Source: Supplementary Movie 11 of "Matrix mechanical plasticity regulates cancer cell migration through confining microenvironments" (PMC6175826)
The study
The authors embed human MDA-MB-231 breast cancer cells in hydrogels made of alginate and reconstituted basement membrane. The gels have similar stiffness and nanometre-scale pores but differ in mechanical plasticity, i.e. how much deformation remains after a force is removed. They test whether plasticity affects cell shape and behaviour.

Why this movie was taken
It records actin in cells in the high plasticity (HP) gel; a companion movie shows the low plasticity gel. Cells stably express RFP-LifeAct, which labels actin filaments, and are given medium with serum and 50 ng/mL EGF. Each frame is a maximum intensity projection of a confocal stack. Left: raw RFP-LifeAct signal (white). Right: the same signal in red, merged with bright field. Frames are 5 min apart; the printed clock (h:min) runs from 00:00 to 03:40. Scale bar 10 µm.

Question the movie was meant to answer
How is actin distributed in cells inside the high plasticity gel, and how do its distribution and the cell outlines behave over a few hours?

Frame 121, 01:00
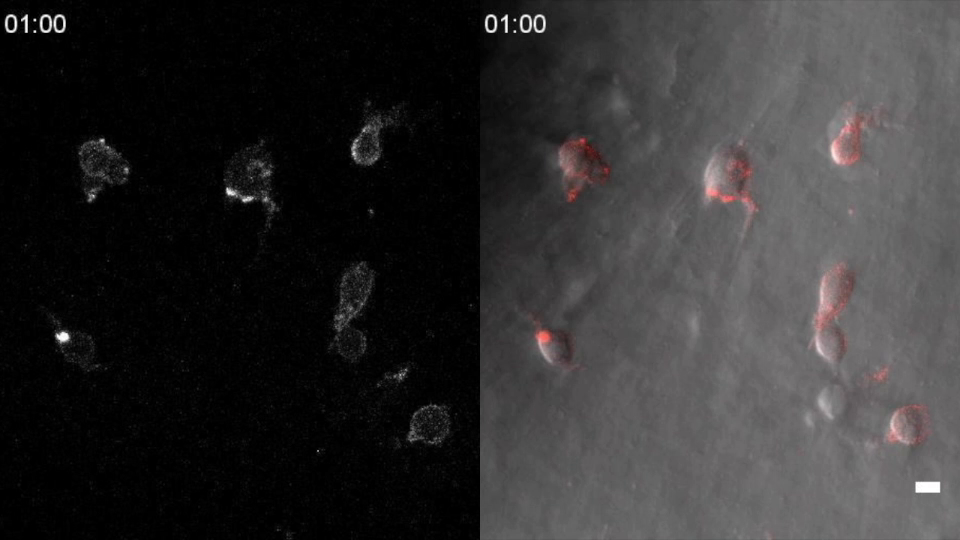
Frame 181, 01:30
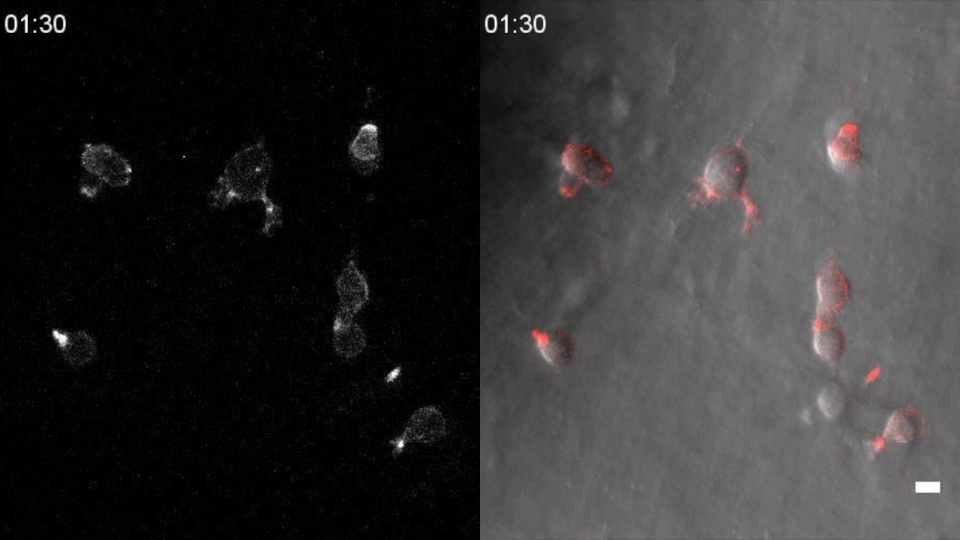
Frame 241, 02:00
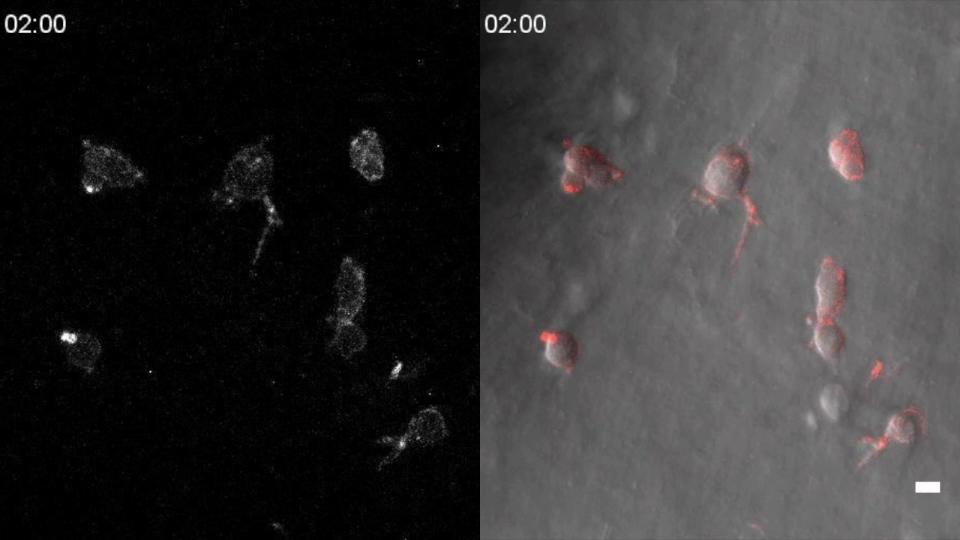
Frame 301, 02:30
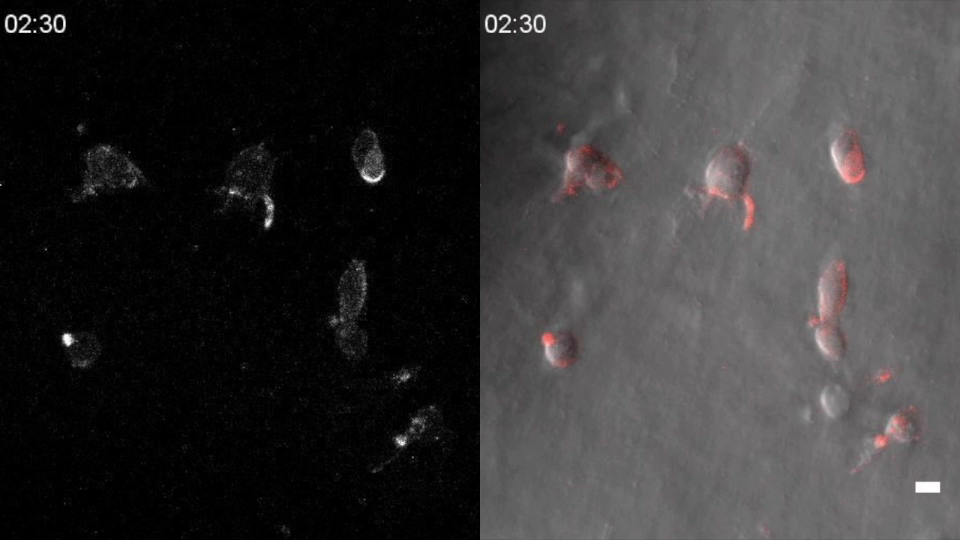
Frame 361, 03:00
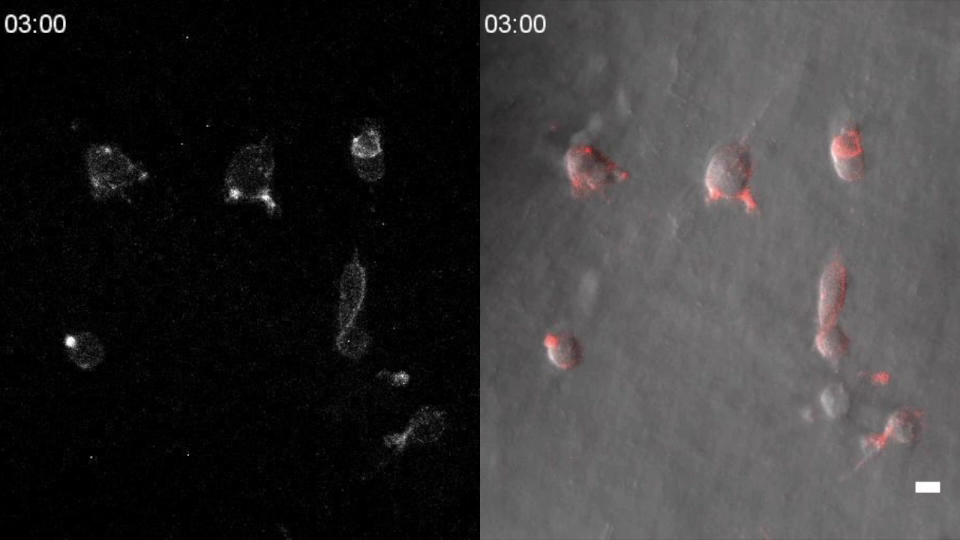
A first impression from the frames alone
Regrown processes retrace earlier paths. Seen: the central cell extends a faint strand by 01:00, withdraws it by 01:05, then re-extends along nearly the same line between 01:35 and 02:00. The lower-right cell rounds up at 01:00 and later sends a process close to its former line. Established: a plastic gel should keep part of an imposed deformation. Inference: the cells may use their own residual channels as mechanical memory. A thin surviving thread or stable internal polarity would give the same picture.

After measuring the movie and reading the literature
Cancer cell arms regrow along earlier lines
In a gel that keeps its dents, two of four long cancer-cell arms that shrank later grew back along nearly the same line, one of them from a stub that never left, and the paper already shows and explains this cycling.

The tests that would show gel memory could not be run: the gel is unlabelled, there is no membrane marker, and the low plasticity movie has no long processes to score. What follows is about paths, not cause.

Of four long processes that shortened, two grew back along their line and two did not. The central cell's second process is the clear case. Its faint distal strand is visible at 00:50-01:00, absent at 01:05-01:35 and strong again at 01:40-02:10; the measurable distal ridge matches within 0.3 µm. The lower-right cell shrank its process to 3-5 µm and extended it again to as much as 25 µm, in the same direction but less exactly: its line differs by up to 0.8-1.1 µm in later episodes and 1.6 µm at 00:40-00:45. All 45 time points are distinct and drift was corrected.

The first reader's account needs correction. The central process was never fully withdrawn: a hooked, brightening base of 13-15 µm stayed, and only the distal part went and came back. The same cell's first process, the larger, vanished by about 01:00, and its shaft path stayed empty to 03:40. The top-right cell also lost a process that did not return at that length, on a coarse measure.

No bright-field groove marks the line in the gap, although this contrast might miss one. A stable base would give much the same picture, and an actin-poor thread is not excluded.

The source paper already covers the finding. Fig. 3a appears to show this very cell and process as an oscillatory actin-rich protrusion. The paper plots length cycles, shows cycles before migration, shows that densified gel and channels persist, and draws a loop from retraction back to protrusion with an opening left in the gel. The review file says channels form in stages. I did not open Supplementary Fig. 9 as an image. Whole cells returning over their own footprints are known on patterned surfaces.

What remains is small: a measured overlap, and one abandoned path beside one re-used path in a single cell. Ordinary cycling from a lasting site into already deformed gel is the most likely reading (about 60%, inferred), with polarity alone next (about 25%). Labelled gel, a membrane marker and counts of re-used against new paths in both gels would separate them.

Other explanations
1. Stable base and polarity alone, no gel memory (about 25%). For: B's hooked base persists; the lower-right cell keeps an actin-rich corner at the old exit; A, whose base was lost, was not re-used. Against: B's distal line matches within 0.3 µm after about 35 min without visible actin, though straight growth from the hook could do this.
2. A thread with too little actin to see (about 10%). For: LifeAct marks actin only, and bright field showed material beyond the actin in the lower-right cell early on. Against: neither actin nor bright-field ridge in B's gap; a finer thread is not excluded.
3. A pre-existing feature of the gel guides both (about 3%). For: A's tip and B's end coincide in projection; bright-field streaks lie nearby. Against: no fibre seen on the path; depth unknown.
4. Drift, focus or repeated frames (about 2%). Against: drift corrected, 45 distinct time points, empty lines read as background. A focus change is not fully excluded for a projection of limited depth.

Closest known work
Nearest: PMC6175826, the source paper (opened in passages): same cell, same cycling, and the same proposed channel widening. Left as new: only a measured overlap of the two paths and the note that one path was not re-used, in single cells. PMC8257581 (opened in passages): whole MDCK cells return over long-lived footprints on micropatterned surfaces; not processes in a plastic 3D gel. PMC10605924 (opened in passages): long protrusions through basement membrane retract, followed by new extensions; no re-used line in the passages read. PMC8956187 and PMC8786978 (abstract openings only): self-made contact guidance by single cells; model of invadopodia cycles.

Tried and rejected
Angular reach maps miss the hooked process B because the radial search breaks at gaps; used only as coarse evidence for the top-right cell. Bright-field length by threshold was unstable from background texture; replaced by lateral profiles. Re-use in low plasticity gel could not be compared. B-path actin at 00:00-00:35 is process A's tip, not an earlier B. My first draft gave the lower-right match as within 0.6 µm; the bins in a check show up to 0.8-1.1 µm in the later episodes and 1.6 µm at 00:40-00:45, so that claim is withdrawn. Control lines are neighbours in one image, so the z values are descriptive only.

